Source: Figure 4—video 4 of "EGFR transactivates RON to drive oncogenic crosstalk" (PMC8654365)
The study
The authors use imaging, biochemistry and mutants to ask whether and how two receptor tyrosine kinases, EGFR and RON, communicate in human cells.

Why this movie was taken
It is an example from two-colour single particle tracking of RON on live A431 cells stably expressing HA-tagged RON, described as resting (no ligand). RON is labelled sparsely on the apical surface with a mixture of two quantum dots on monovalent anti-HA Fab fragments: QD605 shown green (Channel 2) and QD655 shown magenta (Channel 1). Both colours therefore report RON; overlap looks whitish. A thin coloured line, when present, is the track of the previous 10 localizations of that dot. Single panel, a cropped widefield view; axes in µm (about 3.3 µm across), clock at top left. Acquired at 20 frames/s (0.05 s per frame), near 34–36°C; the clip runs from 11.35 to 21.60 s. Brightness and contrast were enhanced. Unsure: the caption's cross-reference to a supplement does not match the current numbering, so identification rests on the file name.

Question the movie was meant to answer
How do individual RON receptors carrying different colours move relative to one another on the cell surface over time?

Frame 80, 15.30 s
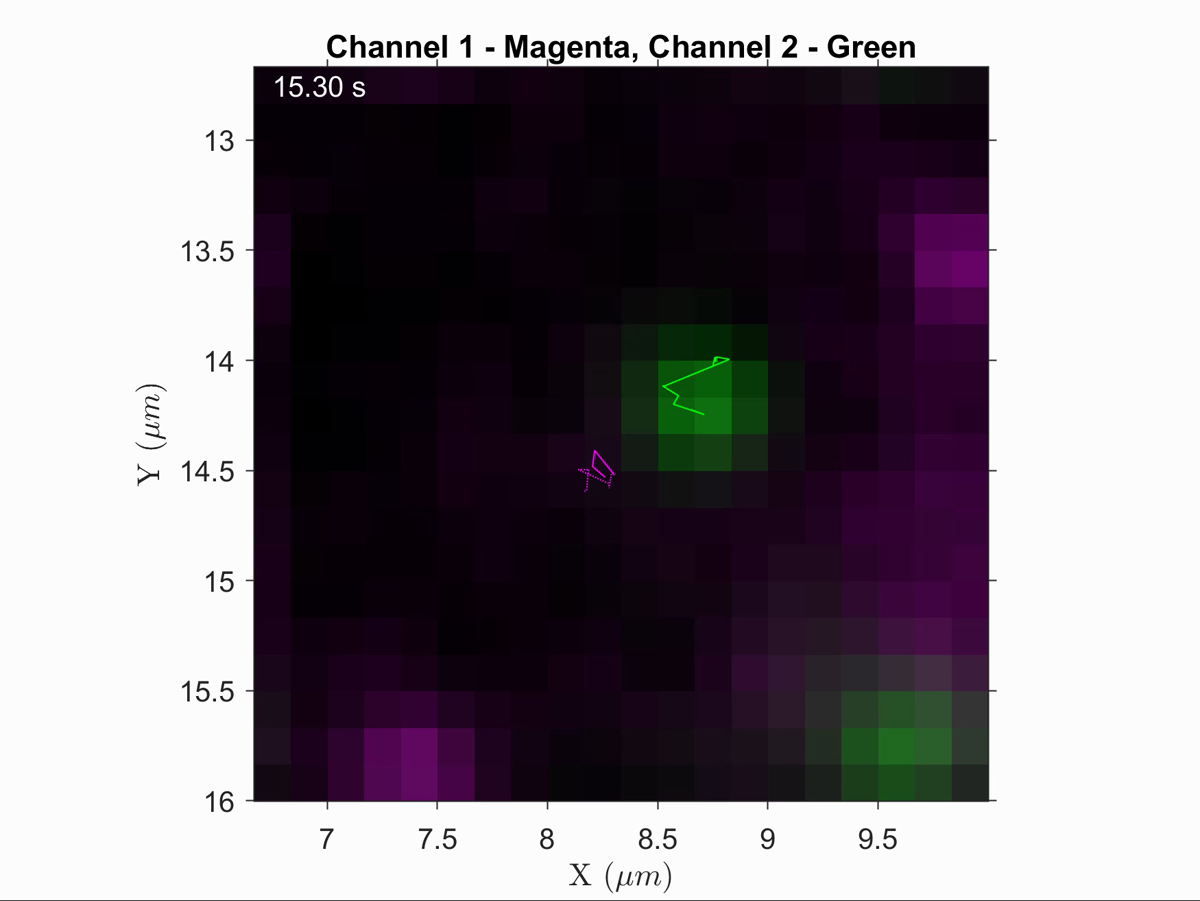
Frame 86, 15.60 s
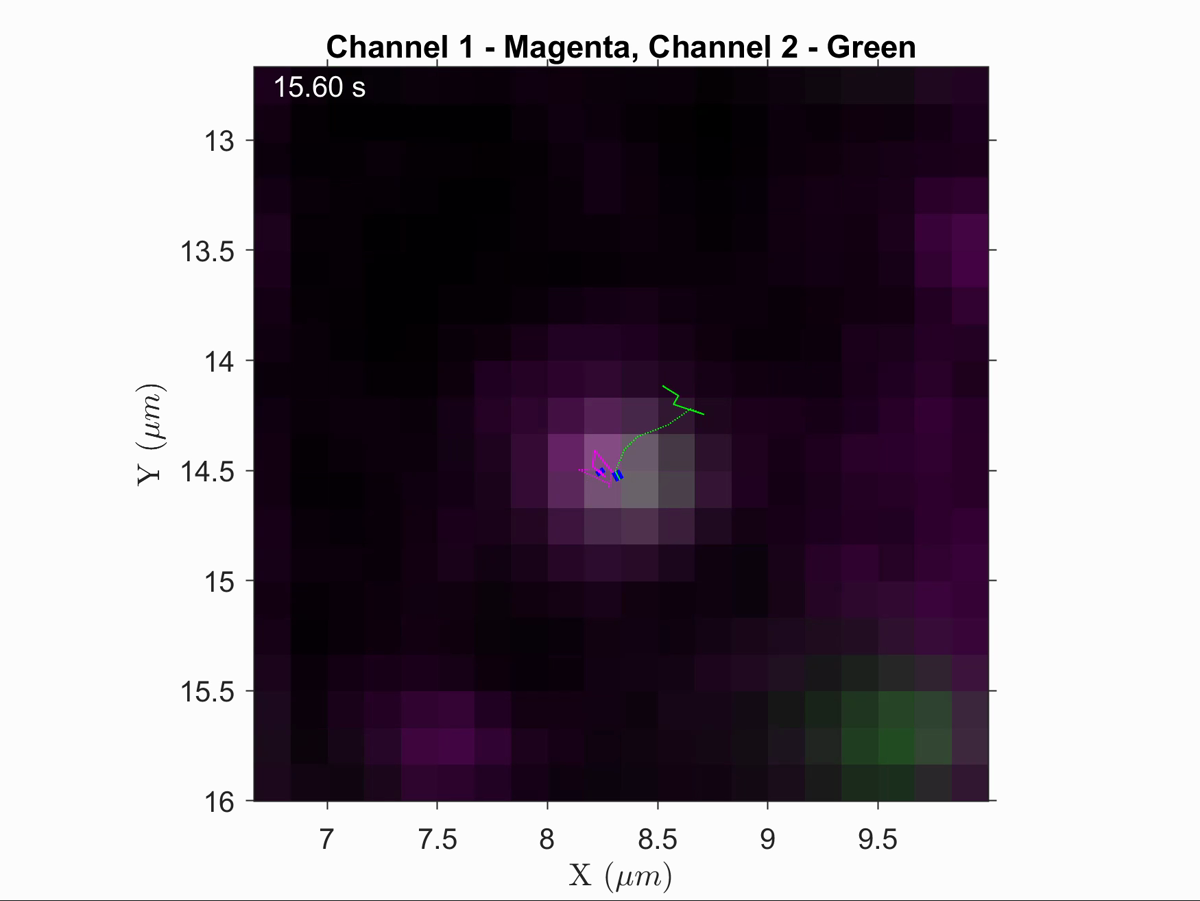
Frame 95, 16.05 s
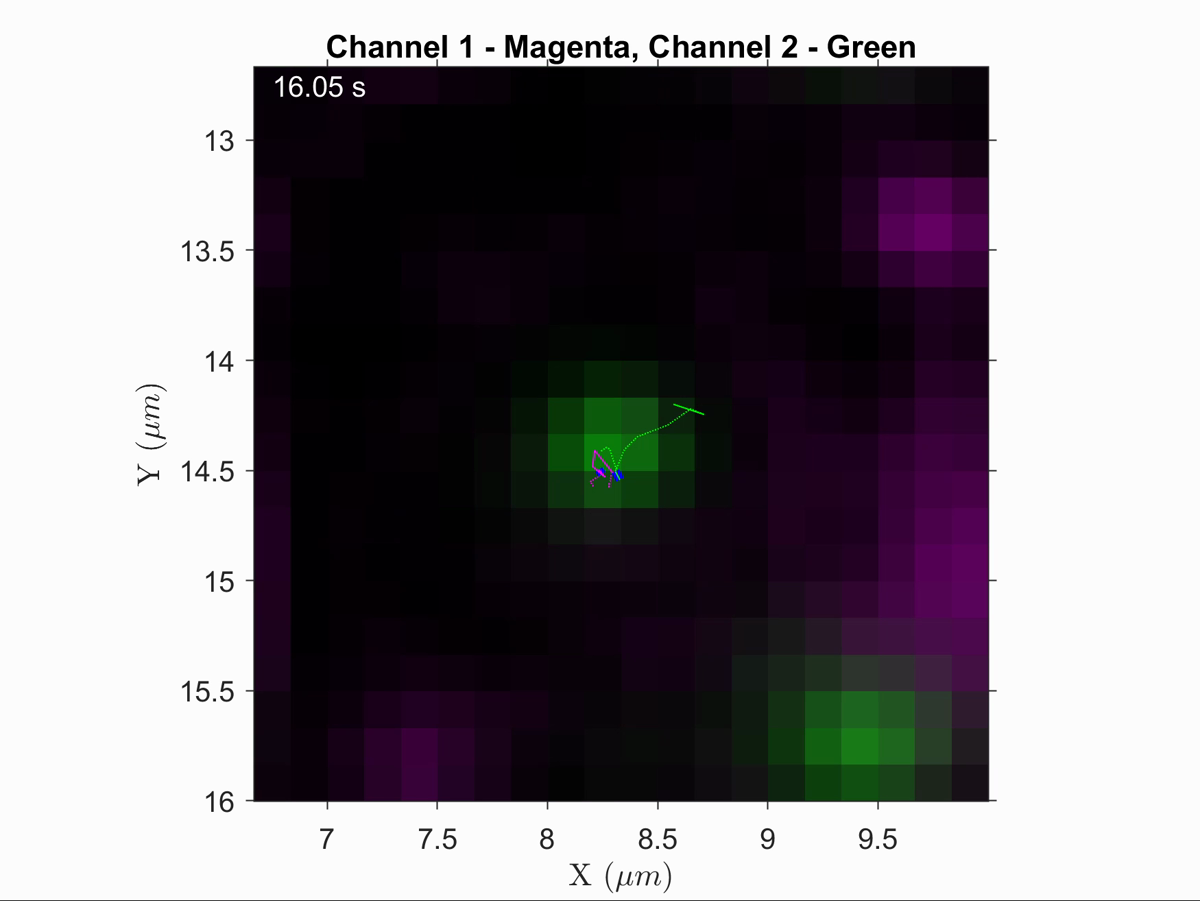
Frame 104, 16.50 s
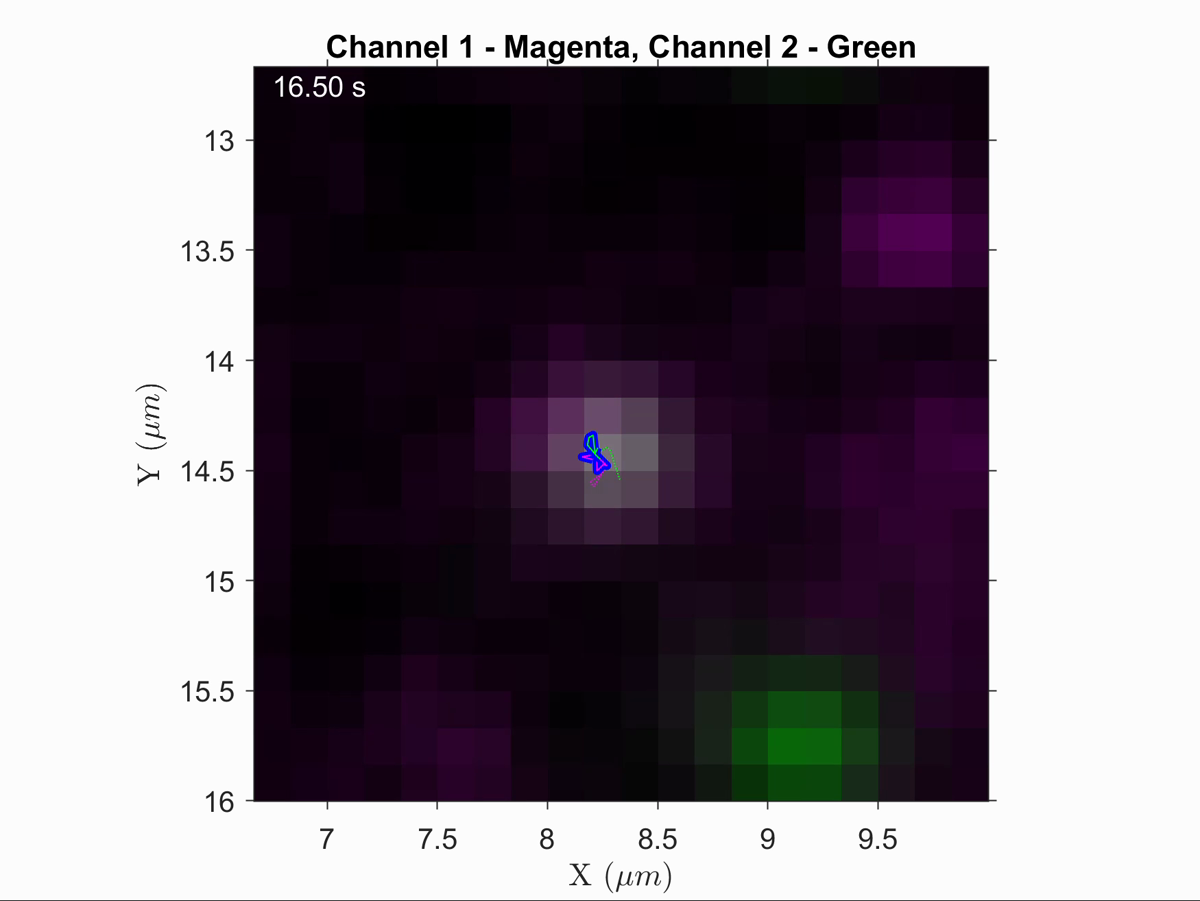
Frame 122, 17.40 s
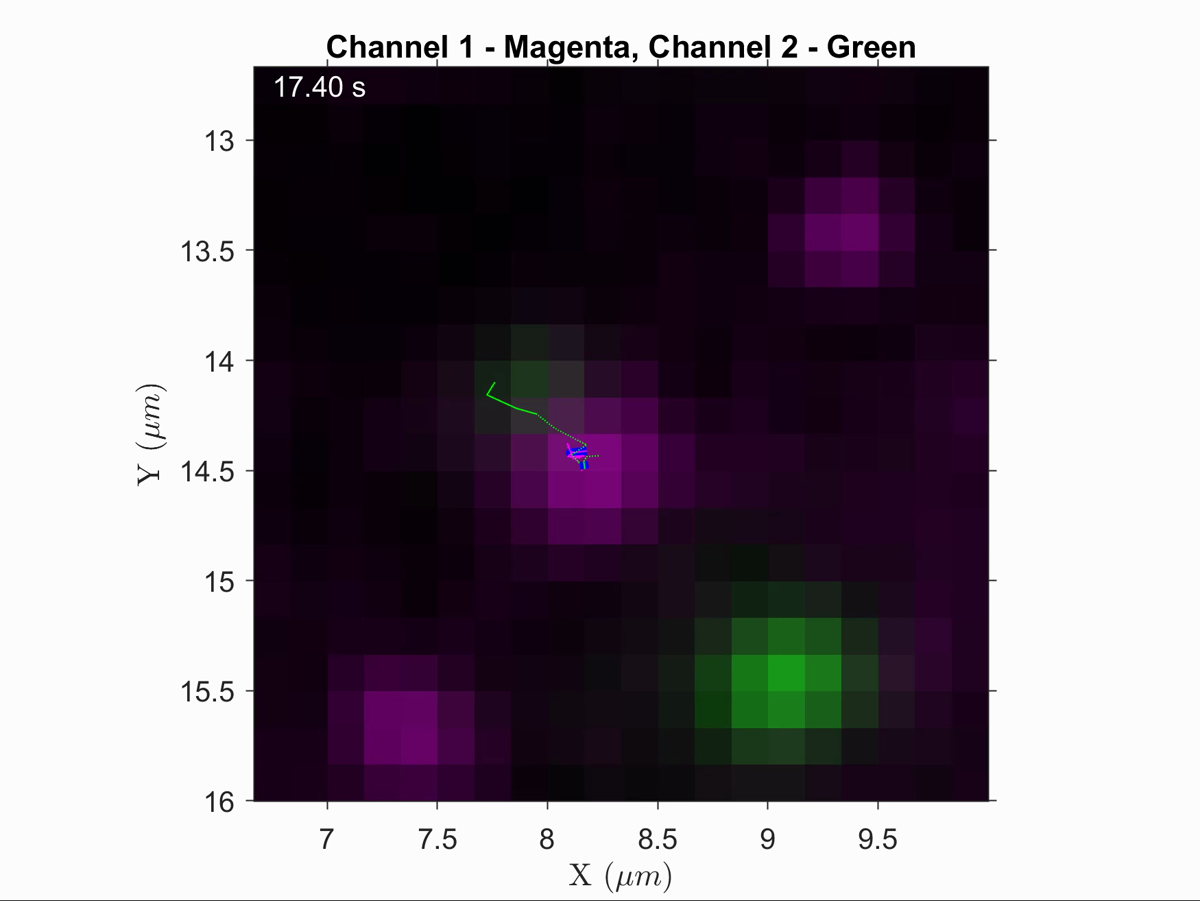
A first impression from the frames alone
Run, arrest beside a held receptor, about 1.4 s of shared position, then abrupt release in resting cells. Seen: the QD605-RON covers about 0.45 µm, stops at the QD655-RON's site by 15.60 s, stays within about 0.1-0.2 µm to about 17.00 s (QD655 partly dark), and is about 0.5 µm away at 17.20 s with both dots bright. The analysis overlay appears on both tracks in this period. Inference: transient ligand-independent RON-RON binding would give arrest and fast release. Co-confinement in an actin or membrane corral gives the same picture, because the pair hardly travels.

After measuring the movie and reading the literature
Published EGFR–RON meeting, mislabelled as resting RON–RON
The brief stop-and-release of one receptor beside another is real (one event, one pair), but it is the EGFR–RON encounter the authors already plot in Figure 4E, with EGF on the green receptor, and not two RON receptors in a resting cell.

The behaviour described is in the pixels, as one event of one pair. Fitting each dot in each frame, the green receptor covers 0.43 µm in 0.2 s, reaches the magenta receptor by 15.50 s, and stays with it until 17.00 s. For the 0.85 s when both are continuously bright their mean separation is 0.068 µm. The separation then rises from 0.07 to 0.48 µm in four frames, with both dots bright. This is the largest such green displacement, but only slightly larger than others in the clip, so the release is quick rather than exceptional. The magenta dot is dark from 15.80 to 16.10 s, and contact there is assumed. Bleed-through is too weak to fake the overlap.

The identity of the pair is wrong, through no fault of the reader. All four stills of Figure 4E match this movie by eye, and its trajectory covers the same coordinates and times. That panel is labelled QD605-EGF and QD655-RON. The file named video 2, captioned as Figure 4E, instead holds the repeated RON-RON pair of figure supplement 1, and video 3 holds the long-lived RON-RON pair of supplement 2. The captions of videos 2-4 are evidently rotated. So green is EGF bound to EGFR, the cell is not ligand-free, and ligand-independent RON-RON binding cannot be inferred here.

With the identity corrected, the event is the paper's own example of a short EGFR-RON interaction, 'a duration of ~1.5 sec', in line with its reported lifetime of about 2 s.

The cause is untested. The decisive comparison, with a dimerization-deficient receptor, cannot be made from these files, and the test I could run went against binding. During contact the steps are not correlated (-0.20, null SD 0.19), and the offset scatter is what two independently jittering dots give. The same test finds correlation in 3 of 4 other pairs (0.76, 0.50, 0.70), though bleed-through was not checked there, and only 0.10 in the slow pair of video 5, which the authors also call a dimer. It lacks power for slow pairs and does not refute binding. The pair also comes within 0.2 µm at other times without being marked as a dimer, and EGFR is independently known to pause in confined and immobile states. The authors' evidence for binding is at the level of the population (Figure 4F).

Verdict: observation confirmed, resting RON-RON interpretation not supported, event already plotted in the source. Binding against shared trapping remains open. The useful by-product is the caption rotation.

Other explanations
(1) Resting RON-RON binding (first reader): follows the video 4 caption; refuted by 4 of 4 matching stills of Fig 4E. About 2-3%. (2) Co-confinement in a corral, pit or other trap: for - RON slow throughout; steps uncorrelated (-0.20, null SD 0.19); offset scatter as for independent jitter; the pair stays within 0.9 µm for 10 s and comes below 0.2 µm in three other spells, none marked as a dimer; EGFR is known to switch between free, confined and immobile states of about 0.5-1 s (PMC4648588). Against - EGFR arrest coincides with arrival at RON. With 17 steps and about 50 nm of jitter the test cannot separate trap from bond; the slow video 5 pair gives only 0.10. About 45%. (3) Chance overlap below the diffraction limit: 18 consecutive frames at a mean of 68 nm with reduced mobility make it less likely. About 10%. (4) Bleed-through, blinking or registration artefact: excluded for the main event (red 9-15 when QD655 is dark; both bright at release; mean channel offset about 11 and 20 nm). Frames 90-96 have no RON signal, so continuity there is assumed. Bleed-through was not checked in the movies used as positive controls, so their correlations may be inflated.

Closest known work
PMC8654365 (source, opened): the same event, plotted in Fig 4E; nothing about the event is left as new, only the video file's caption differs. PMC3661486 (opened): transient and long-lived dimer events of QD-EGF-EGFR on A431 cells, marked by correlated motion; same cell type and kind of assay, homo- rather than heterodimers. PMC4648588 (opened): EGFR alternates between free, confined and immobile states within about a second; basis of the trap rival; two-receptor EGFR-RON contacts not studied. PMC3210321 (Low-Nam 2011; not in the open collection, a check, so not read): by title and by citation in the papers above, EGFR dimerization promoted by co-confinement.

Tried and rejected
Resting RON-RON identity (refuted by 4 of 4 Fig 4E stills). Step correlation as proof of binding (none found in 1 of 1 event; under-powered for slow pairs). Bleed-through of QD605 into red, and repeated frames (neither found in the main movie). 'Abrupt' release as something exceptional (other 4-frame runs reach 0.43-0.47 µm). Diffusion fits for the short approach and release windows are only indicative. Later overlap in frames 192-206: cut off by the clip end.

